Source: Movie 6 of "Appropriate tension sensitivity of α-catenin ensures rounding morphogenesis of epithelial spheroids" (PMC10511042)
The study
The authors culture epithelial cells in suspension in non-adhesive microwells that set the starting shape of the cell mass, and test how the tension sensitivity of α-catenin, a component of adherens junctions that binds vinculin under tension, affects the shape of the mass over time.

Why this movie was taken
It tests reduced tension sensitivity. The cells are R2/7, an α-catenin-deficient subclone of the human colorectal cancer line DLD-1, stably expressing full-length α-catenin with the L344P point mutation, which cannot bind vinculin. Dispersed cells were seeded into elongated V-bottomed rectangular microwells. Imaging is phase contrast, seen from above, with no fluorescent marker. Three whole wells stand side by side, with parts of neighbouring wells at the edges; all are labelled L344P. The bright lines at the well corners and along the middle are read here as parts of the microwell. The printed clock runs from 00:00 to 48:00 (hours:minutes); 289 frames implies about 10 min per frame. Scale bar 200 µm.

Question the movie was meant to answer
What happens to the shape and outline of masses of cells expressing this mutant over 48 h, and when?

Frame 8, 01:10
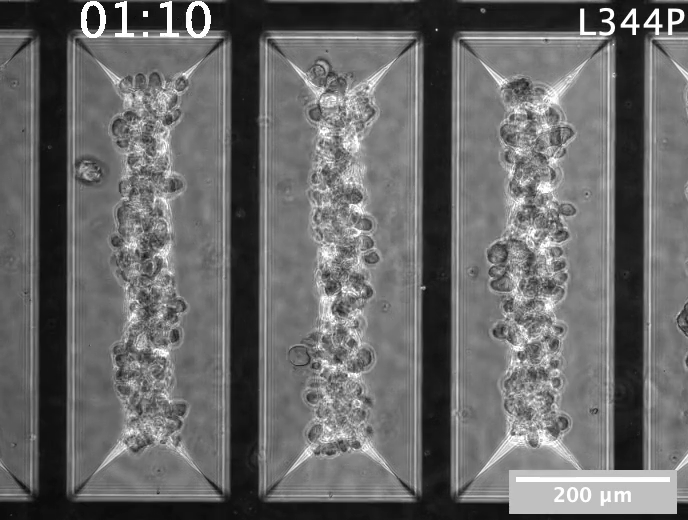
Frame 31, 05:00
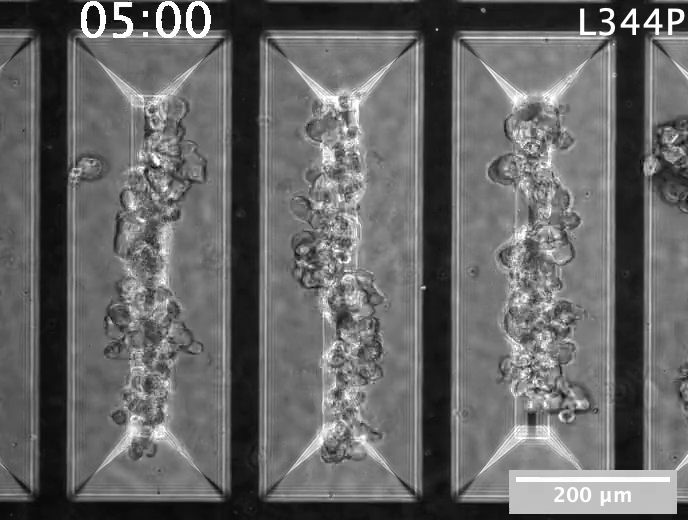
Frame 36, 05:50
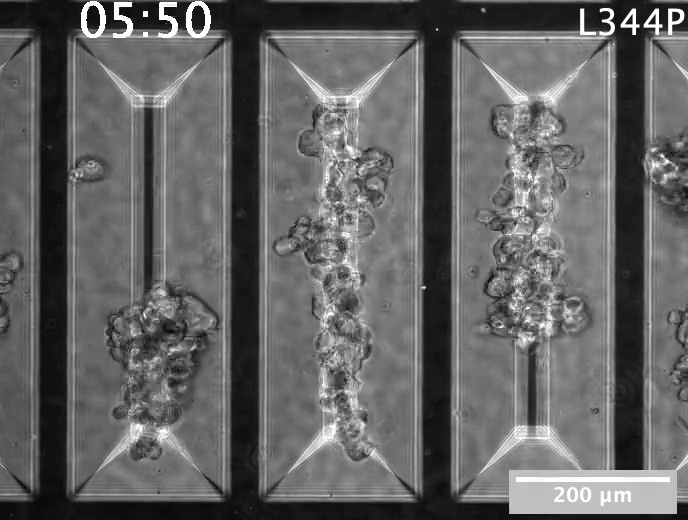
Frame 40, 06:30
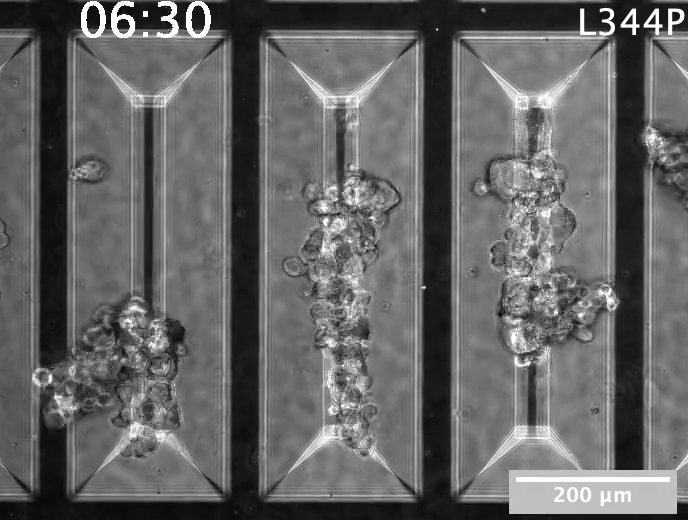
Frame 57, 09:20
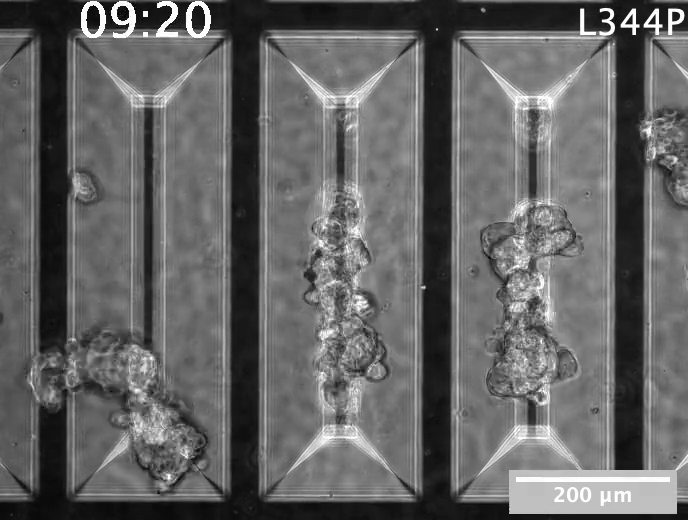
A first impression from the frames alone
Several separate wells leave the full-length state within about an hour or two of each other. Seen: at 04:00 the three strips still fill their grooves. By 05:00 the right-hand mass has bared one end and the part-visible neighbour is already bunched. At 05:30-05:50 the left-hand mass collapses, and by 06:30 the middle mass is drawing in. Inference: wells that do not touch change state in a narrow window after hours of little shortening. A shared cell-age threshold, such as enough linked clumps for force to cross the whole strip, would give this. So would a shared disturbance of the dish. The companion movies described in the notes start at about 03:00-04:20, so vinculin binding may set the delay before a percolation-like switch rather than the contraction itself.

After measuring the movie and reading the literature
Shared waiting period before cell strips shorten
Three of three whole strips of loosely joined mutant cells, in separate wells, keep nearly their full length for over four hours and then start shortening within about an hour of each other, which matches the waiting phase and slight mutant delay the source paper already reports.

What is not tested comes first. The movie has no junction marker, so neither contact maturation nor percolation can be tested here, and there is only one untreated L344P recording.

Cells seeded loose in a long groove must stick to their neighbours before the strip can round up. The first reader noticed that separate L344P strips leave the full-length state at nearly the same time. That holds in 3 of 3 whole strips: at 04:00 they have 0.93-1.02 of their starting length, and they fall below 90% at 4.7, 5.3 and 5.7 h. The part-visible neighbour bunches between 04:50 and 05:00.

A jolt to the dish is unlikely. The walls move by no more than 0.15 pixel, the onsets are staggered by an hour, and the strips retract from different ends. The same measurement finds no shortening in 3 of 3 wells of alpha-catenin-deficient parent cells. DLD-1 and wild-type wells in Movie 4, three each, start at 2.8-3.8 h; an earlier rule put one wild-type well at 4.7 h, level with the first L344P strip.

'Switch' fits only 1 of 3 strips: the left one drops to 0.44 of its length by 06:00, while the other two shorten over hours. Wild-type masses with myosin II inhibited still begin at 4.3-4.7 h in 3 of 3 wells, so a myosin-driven threshold is not required there; L344P was not filmed that way. Vinculin binding as sole timer is not supported. L344P is later than wild type, but mutants with increased binding also tend to be late by the better rule, although the earlier rule did not show this for 3RE and 1-402.

The source paper already has the core. It names a latent phase of 4-5 h in which cells oscillate without shape change, then a rising phase. It states that L344P causes a slight delay and plots it with 42 and 46 masses. It describes folding events with sudden rises in circularity in single masses; the left-hand collapse may be one, which is inference. Other work splits spheroid formation into aggregation and compaction with line-dependent timing.

What remains new is small: onset per well, and its spread, in three wells. Whether lag and later rate vary independently could be measured in the authors' existing masses. The finding is ordinary, and I rate its interest low.

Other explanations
1) Shared dish, stage or fluid disturbance (about 5%). For: close onsets; the small stuck clump shows a brief rise in motion near frames 29-31, but it is equally active later. Against: 1 h stagger, different ends, wall shift at most 0.15 px, similar lags in other recordings.
2) Percolation-like switch, enough linked clumps for the whole strip to move (about 12%). For: near-constant length then abrupt collapse in 1 of 3 strips. Against: 2 of 3 shorten over hours. Three WT wells with blebbistatin still start at 4.3-4.7 h (not rerun with the better rule), so myosin II force is not required in WT; this does not exclude a switch not driven by myosin, and L344P was not filmed with blebbistatin. Linkage between clumps was not measured.
3) Vinculin binding alone sets the delay (about 5% in simple form). For: L344P later than WT. Against: increased-binding mutants also tend to be late by a check (3RE 3.7-6.2, 1-402 4.3-8.8, L378P 8.3 h in 1 of 3). This counter-evidence is weak: a check gives 3RE 3.7-3.8 and 1-402 2.3-4.3 h. The paper's text independently reports a 3RE delay.
4) Chance closeness of three wells (about 3%). Against: grouping in DLD-1 and WT wells.

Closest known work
PMC10511042 (opened; the source) is the nearest: same wells, same waiting phase, same L344P delay. Left as new: only onset per well and its spread, in 3 wells.
PMC6361217 (opened, passages): spheroid formation split into aggregation, compaction and growth, with E-cadherin, actin and microtubules driving the first two and line-dependent timing; other lines, no alpha-catenin mutants.
PMC6308197 (opened, part): rod microtissues shorten over 24 h, imaged at 0, 2, 6 and 24 h, so onset is not resolved; other cells.
PMC8055543 (abstract only): rigidity percolation in zebrafish blastoderm; a parallel in principle only.
PMC5087688 (search opening only): alpha-catenin force transduction in zebrafish; no waiting time in what I read.

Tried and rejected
Dish disturbance: not supported. Stuck clump as a disturbance marker: too variable. Otsu length rule: failed on the left well (clock text) and on 3RE and L378P wells with blebbistatin (no onset in one 3RE well, 24-25 h in the others, against visibly earlier shortening), and was noisy at 3RE edges; replaced by the largest run in main, Movies 3-5 and part of Movie 9. Movie 3: 4 of 8 long wells separable. Not run: dependence on seeding density or initial mass size, E-cadherin level, junction connectivity, lag against shortening rate.

